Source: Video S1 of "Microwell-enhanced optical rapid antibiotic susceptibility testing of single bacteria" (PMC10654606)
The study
The authors focus a red laser on a reflective silicon surface in a chamber of living, motile bacteria, record the reflected light with a photodiode, and test whether this readout can be used for antibiotic susceptibility testing.

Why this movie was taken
It is part of the basic description of the readout, with the microscope image and the laser signal recorded together. The bacteria are motile E. coli (MG1655 with IS1, a hypermotile strain) in LB growth medium; no antibiotic is mentioned for this recording. The related figure gives a density of OD 0.05 and says the laser is focused on a microwell (wells 8 µm wide, 285 nm deep). Top: greyscale microscope view, no fluorescent marker; the bright round spot is presumably the 633 nm laser, focused to about 4 µm. Bottom: reflected intensity relative to its time average (Vnorm, %), against time in seconds. The time axis runs from 0 to just under 180 s; the paper says the movie is sped up 3.3 times. No scale bar is shown.

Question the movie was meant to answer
Does the reflected laser signal change in relation to where bacteria are relative to the laser focus, and if so, how?

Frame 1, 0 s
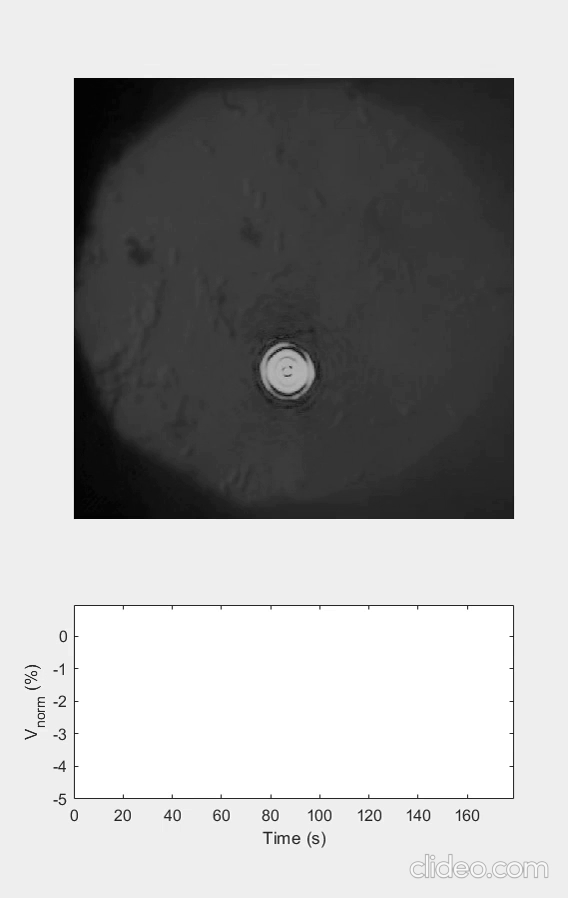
The system is a thin suspension of motile *E. coli* swimming above reflective silicon. Each cell is a rod, typically about 1 µm by 2-3 µm, driven by several helical flagella whose rotary motors run on the proton gradient across the inner membrane. In other work, such cells run at roughly 20-30 µm/s while the motors turn counter-clockwise and tumble to a new heading when some motors reverse. Near a surface they tend to linger and swim in curves.

The unlabelled cells are visible because their protein-rich cytoplasm refracts light more than LB does. For the same reason, a cell entering the roughly 4 µm laser focus should scatter or phase-shift light and change what reaches the photodiode. At typical speeds a crossing would last only a fraction of a second, whereas a loitering or attached cell would disturb the signal for longer. The recording tests that link.

At this moment, faint rod-like bodies, probably bacteria, lie scattered at various orientations, most clearly on the side of the field left of the laser. The ringed laser spot is too bright to tell whether its fine central markings are a cell or interference. One still cannot show which cells are swimming, and the intensity trace is still empty, so there is no response to interpret yet.

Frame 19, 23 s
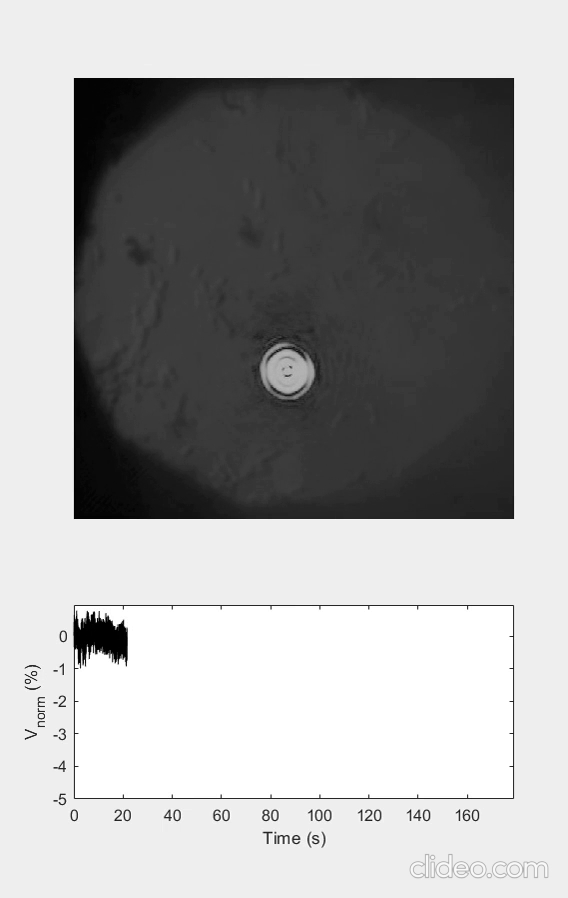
No cell has yet blocked the laser focus strongly or for long: over the first 22 s or so of trace, reflected intensity stays within about 1% of its average. The rapid fluctuations may combine detector noise with weak scattering from swimmers passing above or beside the beam, and this stretch cannot separate the two. After about 15 s the band sags by a few tenths of a percent, which could be a cell at the edge of the focus or slow optical drift; no body is seen entering.

The bacteria already fall into different classes of movement. Several rods left of the laser hold both position and angle, so they are probably firmly attached cells or fixed marks. A group of upright rods near the lower rim keeps its place but leans over by 23 s, and a single rod beside the laser's fringes also changes angle, as cells held loosely at the surface would. Short rods that appear beside the laser in one view near 4 s and are gone in the next are probably free swimmers, which travel too far between views to be followed.

The markings inside the laser spot persist apart from a brief change near 5 s, so interference explains them better than a resident cell.

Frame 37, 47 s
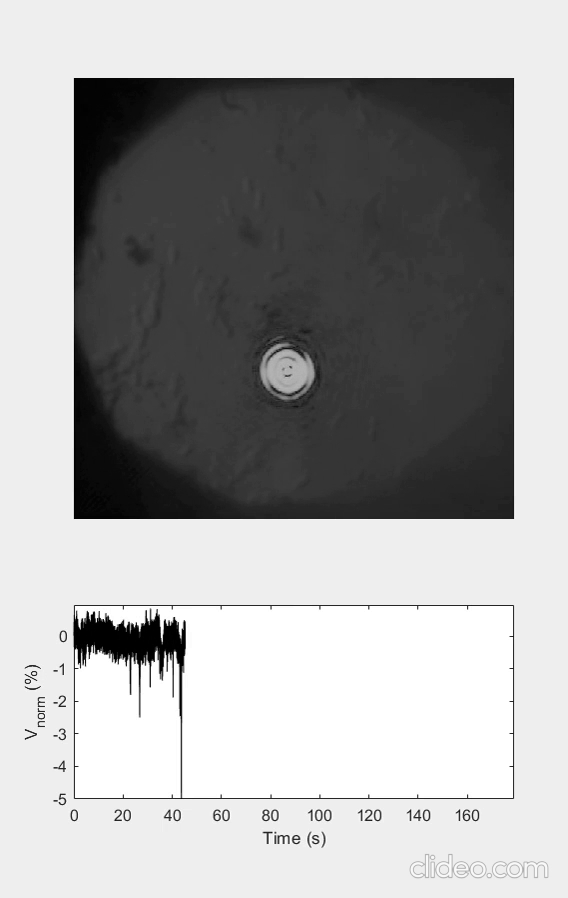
Swimming cells are probably now crossing the laser focus one at a time, each briefly scattering light away from the photodiode. After the quiet start, reflected intensity drops sharply near 23, 27, 31 and 40 s, by about 1.5-2.5%, then plunges near 44 s to the bottom of the -5% axis, so its full depth may be hidden. At 20-30 µm/s a cell would cross 4 µm in 0.13-0.2 s, which fits such narrow dips. Depth probably reflects how centrally and how close to the focal plane a cell passes; the deepest could also be two cells together.

A shallower dip near 35-36 s lasts about a second, as a slower cell or one skirting the beam might produce. As it develops, the laser's ring pattern changes more strongly than in any earlier view and its inner markings rearrange, then it returns to its usual form. Something therefore probably altered the light at the focus itself. A weaker change in the rings accompanies the plunge.

No cell is resolved inside the bright spot, and drifting debris or a small optical disturbance remains possible. The sharp dips recover within a second or so, so nothing appears to have stuck in the focus, but the band as a whole still sits a few tenths of a percent low after only a brief return near 33 s.

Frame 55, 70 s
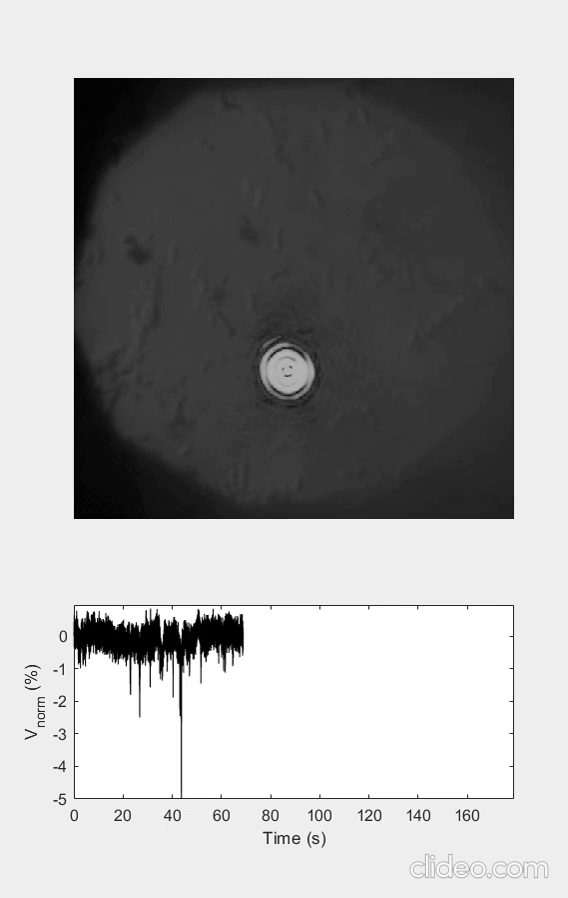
Swimmers seem to have left the laser focus largely clear. After the plunge near 44 s, the trace shows only shallow dips, the clearest about 1.4% near 51-52 s and about 1.1% near 61 s, consistent with cells clipping the beam's edge or passing out of focus. Independently wandering cells would arrive irregularly, so this lull needs no change in motility.

The baseline itself stayed a few tenths of a percent low until about 50 s, then rose to slightly above average. A cell lingering beside the focus and then leaving could do this, but so could slow optical drift; no such cell is resolved.

Near the lower rim, the same group of rods swings from a diagonal lean before 55 s to upright, leans again at about 60 s, and stands upright from about 64 s, always around the same place. This fits cells loosely tethered or partly stuck and turning together, rather than swimmers passing through. They lie well outside the focus and leave no obvious mark on the signal.

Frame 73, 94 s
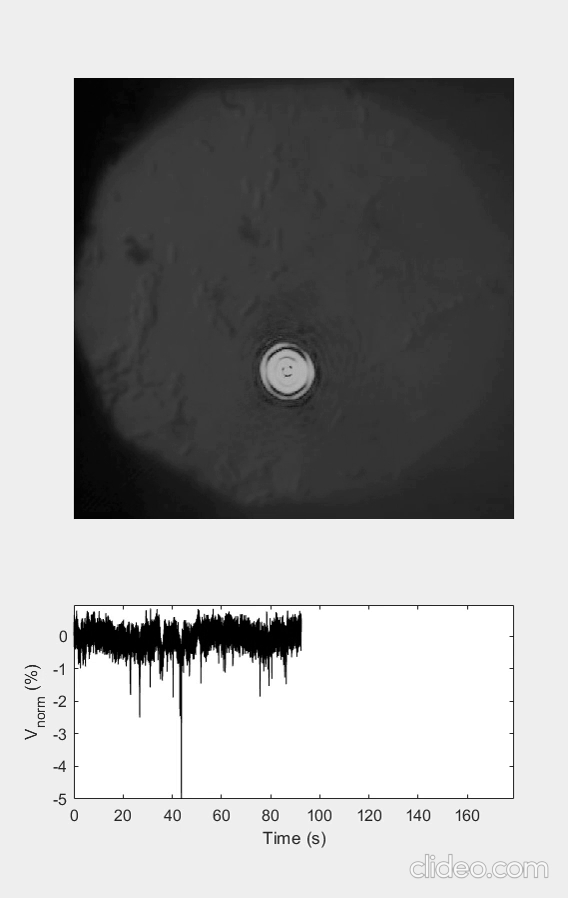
Swimming cells are probably crossing the laser focus again after the lull. Reflected intensity drops briefly to about -1.9% near 75-76 s, then to about -1.3 to -1.5% near 79-81 s and again near 86 s. Each dip is narrow and recovers, as expected if a cell scatters light while passing through and then swims on. None approaches the plunge at 44 s, so these passes were probably off-centre or out of focus. The laser's rings and nearby fringes change in the two views just before the 79 s dip, which supports a disturbance at or close to the focus, although no cell is resolved there.

In other work, *E. coli* near a solid surface swims in circles tens of micrometres across, so one cell returning every few seconds could produce this cluster; separate cells arriving by chance would fit equally well. The baseline also sags slightly and recovers by about 88 s, with no cell seen lingering in the focus.

Near the lower rim, the rods lean over from about 77 s, swing part-way back near 87-88 s and lean again, still around the same place, as loosely tethered cells would. The single rod beside the laser's fringes is indistinct for much of this interval and clear again at 94 s in its old place, probably after turning out of the focal plane. The rods further left hold still.

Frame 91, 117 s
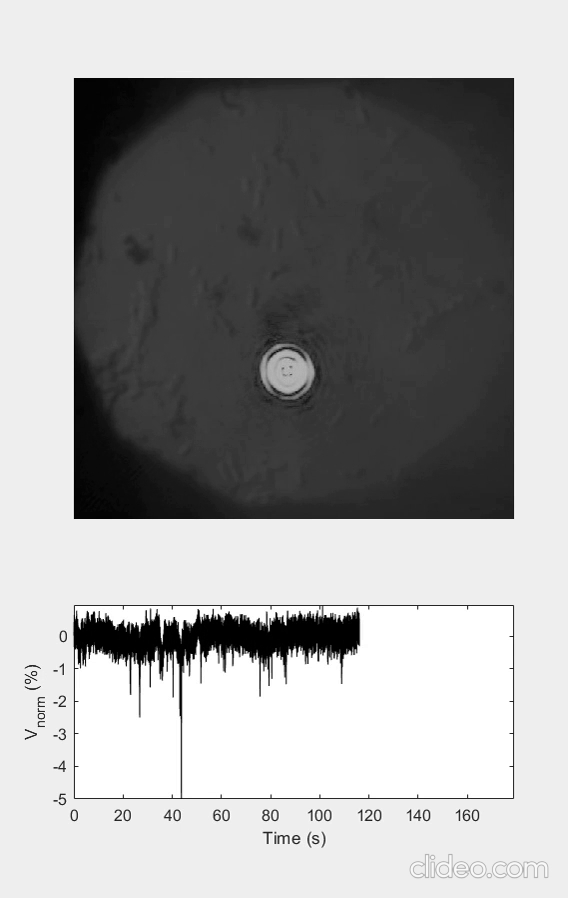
The laser focus is again mostly free of cells. Only one clear dip appears, a narrow fall to about -1.4% near 109 s that recovers at once, as a single swimmer passing off-centre or out of focus would produce. A rod lies just beyond the laser's fringes in the view right after this dip and is gone in the next, so it may be that swimmer leaving. Long gaps are expected: OD 0.05 is typically about 4 × 10⁷ *E. coli* per ml, or roughly one cell per 25,000 µm³, so a focus only a few micrometres wide should usually be empty. The gap of more than 20 s before this dip weakens my idea of one cell circling back every few seconds, unless it left.

Cells outside the focus stay active without an obvious mark on the signal. The rod beside the fringes stays in place from 94 to 104 s while its angle changes, and the group near the lower rim swings upright at about 99 s and leans again from about 110 s. A body roughly a spot-width from the laser's edge therefore seems too far away to matter.

At 117 s the markings inside the laser spot differ and fringes beside it darken. A nearby cell could alter the interference this way, but none is resolved, intensity stays near baseline, and similar changes near 100 and 104 s passed without a clear dip.

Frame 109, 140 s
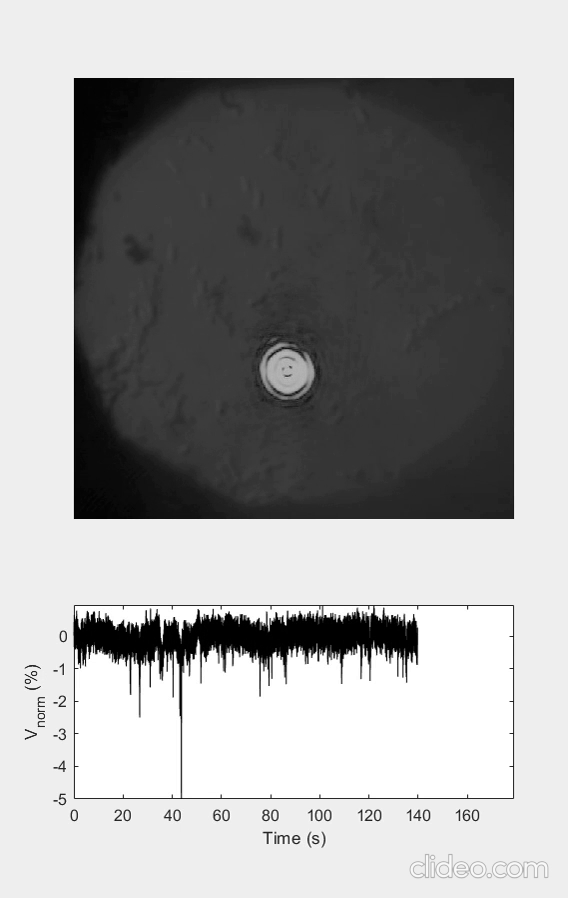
Swimming cells are probably clipping the laser focus again: reflected intensity falls briefly to about -1.3 to -1.4% near 117, 120, 132, 133 and 135 s and recovers each time. These shallow dips fit off-centre or out-of-focus passes, and their uneven spacing fits chance arrivals in a sparse suspension. Free swimmers are present: between about 125 and 134 s, rods appear at separate places left of the laser in one view and are gone in the next. The band also settles slightly lower after about 135 s, too little to tell a loitering cell from drift.

The dip near 117 s came just after the fringes beside the laser had darkened, while the trace still ended near 116 s, and the spot then returned to its usual pattern. The spot changes again between the dips near 133 and 135 s. Such pairings support a cell near the beam, although none is resolved and earlier spot changes without a dip show that the match is loose.

Near the lower rim, the rods lean at about 121 s, stand upright from about 124 to 135 s, then lean again around the same place. This recurrence strengthens the reading of loosely tethered cells turning in place, though video compression could also blur faint cells.

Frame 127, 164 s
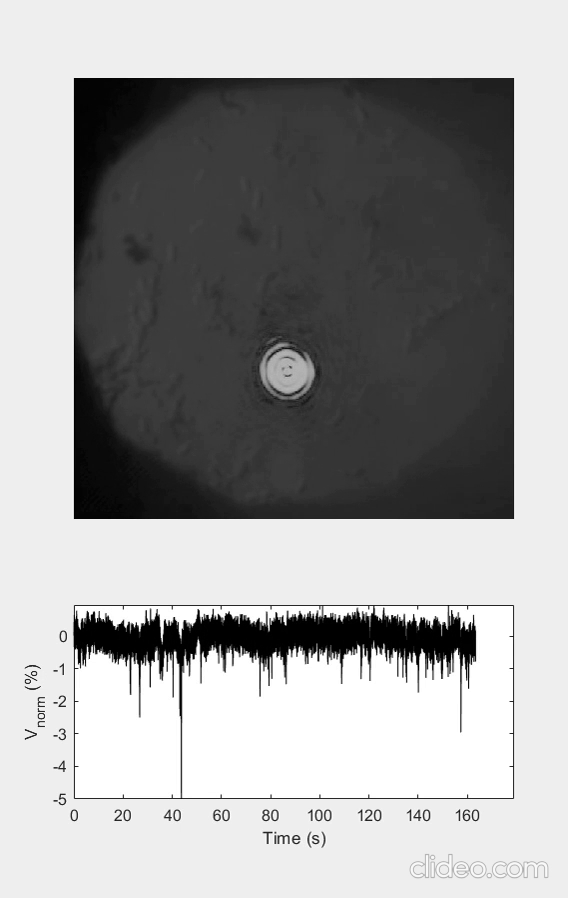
A swimming cell has probably crossed close to the centre of the laser focus: near 157 s reflected intensity falls briefly to about -3%, the deepest dip since the plunge at 44 s, and recovers at once, so the cell did not stay. Shallower dips, about -1.7% near 140 s and -1.6% near 160 s, with smaller ones between, fit cells clipping the beam. Dips are now more frequent than in the lull before 109 s, but chance arrivals can cluster without any change in motility.

The baseline stays a few tenths of a percent low for most of the time from about 135 s, so the sag noted earlier persisted. A cell loitering at the beam's edge could cause this, as could slow drift or more cells nearby.

Bodies beside the laser now coincide with some dips. The rings change strongly when the trace reads about 145 s, and a dark streak lies against the fringes one view later, during a dip near 146 s. A short dark body touches the fringes when the trace reads about 159 s, just before the dips near 159.5 and 160 s, and is gone within about 3 s. These are probably swimmers passing close to the beam, though none is resolved inside it. Near the lower rim, the tethered-looking rods keep changing angle without a matching mark on the signal.

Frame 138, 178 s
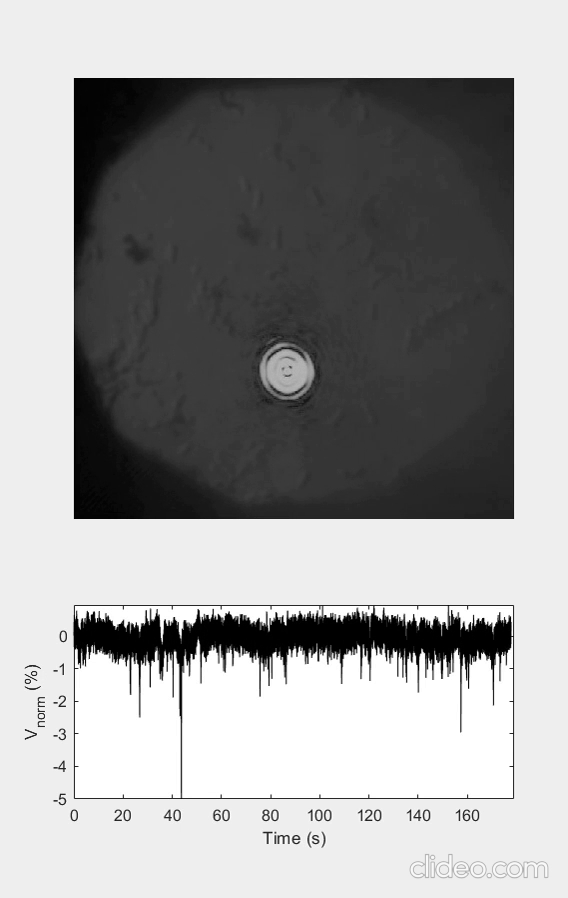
One more swimming cell has probably crossed the laser focus: near 171 s reflected intensity drops briefly to about -2.1%, then recovers. The dip is deeper than most but shallower than those at 44 and 157 s, suggesting a fairly central pass. The laser's rings and inner markings change in the two views before it, as an approaching cell might cause, then settle. A smaller dip, to about -1.4%, follows near 173 s. The trace otherwise stays near its usual band to the end, so no cell appears to have settled in the focus for long.

The rod beside the fringes is clear again from about 168 to 177 s, turning in place, and is indistinct at 178 s. It was present both during and after the 171 s dip, so its presence alone does not lower the signal. Rods near the lower rim lean again and stay around their old place.

Over the whole recording, brief, irregular, recovering dips fit motile cells passing through the beam. The spot's ring pattern tends to change when the signal dips, whereas movement far from the laser shows no such relation. Because no cell is resolved inside the bright spot, the link remains an inference; cell-free medium or non-motile cells would test it.

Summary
Each *E. coli* cell, driven by its rotating flagella, should scatter or phase-shift light when it enters the laser focus, changing what reaches the photodiode until it swims out. Reflected intensity stayed within about 1% of average until 22 s. Narrow falls of about 1.5-2.5% followed at 23-40 s, then a plunge at 44 s reached the axis limit of -5%. Shallower dips came at 51-86 s, only one clear dip (109 s) between 88 and 116 s, and more from 117 s, including about -3% at 157 s and -2.1% at 171 s. Each dip recovered, so probably no cell settled in the focus. The uneven timing fits sparse swimmers arriving by chance; depth probably reflects how centrally and how near the focal plane they passed. Three kinds of rod lay outside the focus: fixed ones left of the laser, others that turned in place (a group near the lower rim and one beside the laser's fringes), and rods seen in a single view, probably free swimmers.

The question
Yes in outline, though not cell by cell. The signal falls briefly, by about 1-5%, and it appears to respond to what happens at or near the focus. The laser's ring pattern tends to change when the signal dips: it was strongly altered in 41% of views taken within about 0.7 s of a dip, against 21% of the others, a link stronger than in any time-shifted comparison. The clearest cases are at 35 and 145 s. The link weakens with distance from the spot and is absent more than about two spot-widths away and in the lower-rim group. Dark bodies at the fringes near 146 and 159 s coincide with, or come just before, dips. However, glare hides cells inside the spot, and views 1.3 s apart miss most crossings of a fraction of a second. Some ring changes (near 99 and 103 s of trace) came without a clear dip, and debris or a small optical disturbance could change rings and signal together.

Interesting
1. About 25 dips occurred in 178 s. For bulk swimmers at OD 0.05 and 14-25 µm/s, I estimate only four to seven crossings of a sensing zone 4 µm wide and 10 µm tall, so cells may gather near the silicon or circle back; in other work, *E. coli* tumbles less near a surface and becomes trapped there (PMC5082759). Low confidence: the zone's height is unknown. Test: track cells at several heights and compare dip intervals with a random model across densities.

2. The baseline sagged by tenths of a percent around 15-50 s, near 72-80 s and again from about 135 s. Cells lingering at the beam's edge could cause this, as could drift. Low confidence. Test: use cell-free medium, non-flagellated cells, and flagellated cells with paralysed motors.

3. The lower-rim group and the rod beside the laser swung repeatedly around fixed places, their angles varying by about 20-25° (standard deviation), while rods further left stayed within about 1°. They are probably loosely tethered cells beside firmly attached ones. Moderate confidence that their behaviour differs, low on what drives it. The near rod turned without an obvious mark on the signal, which helps to limit the sensing range. Test: fast uncompressed imaging, with labelled flagella and mutants lacking adhesive fimbriae.

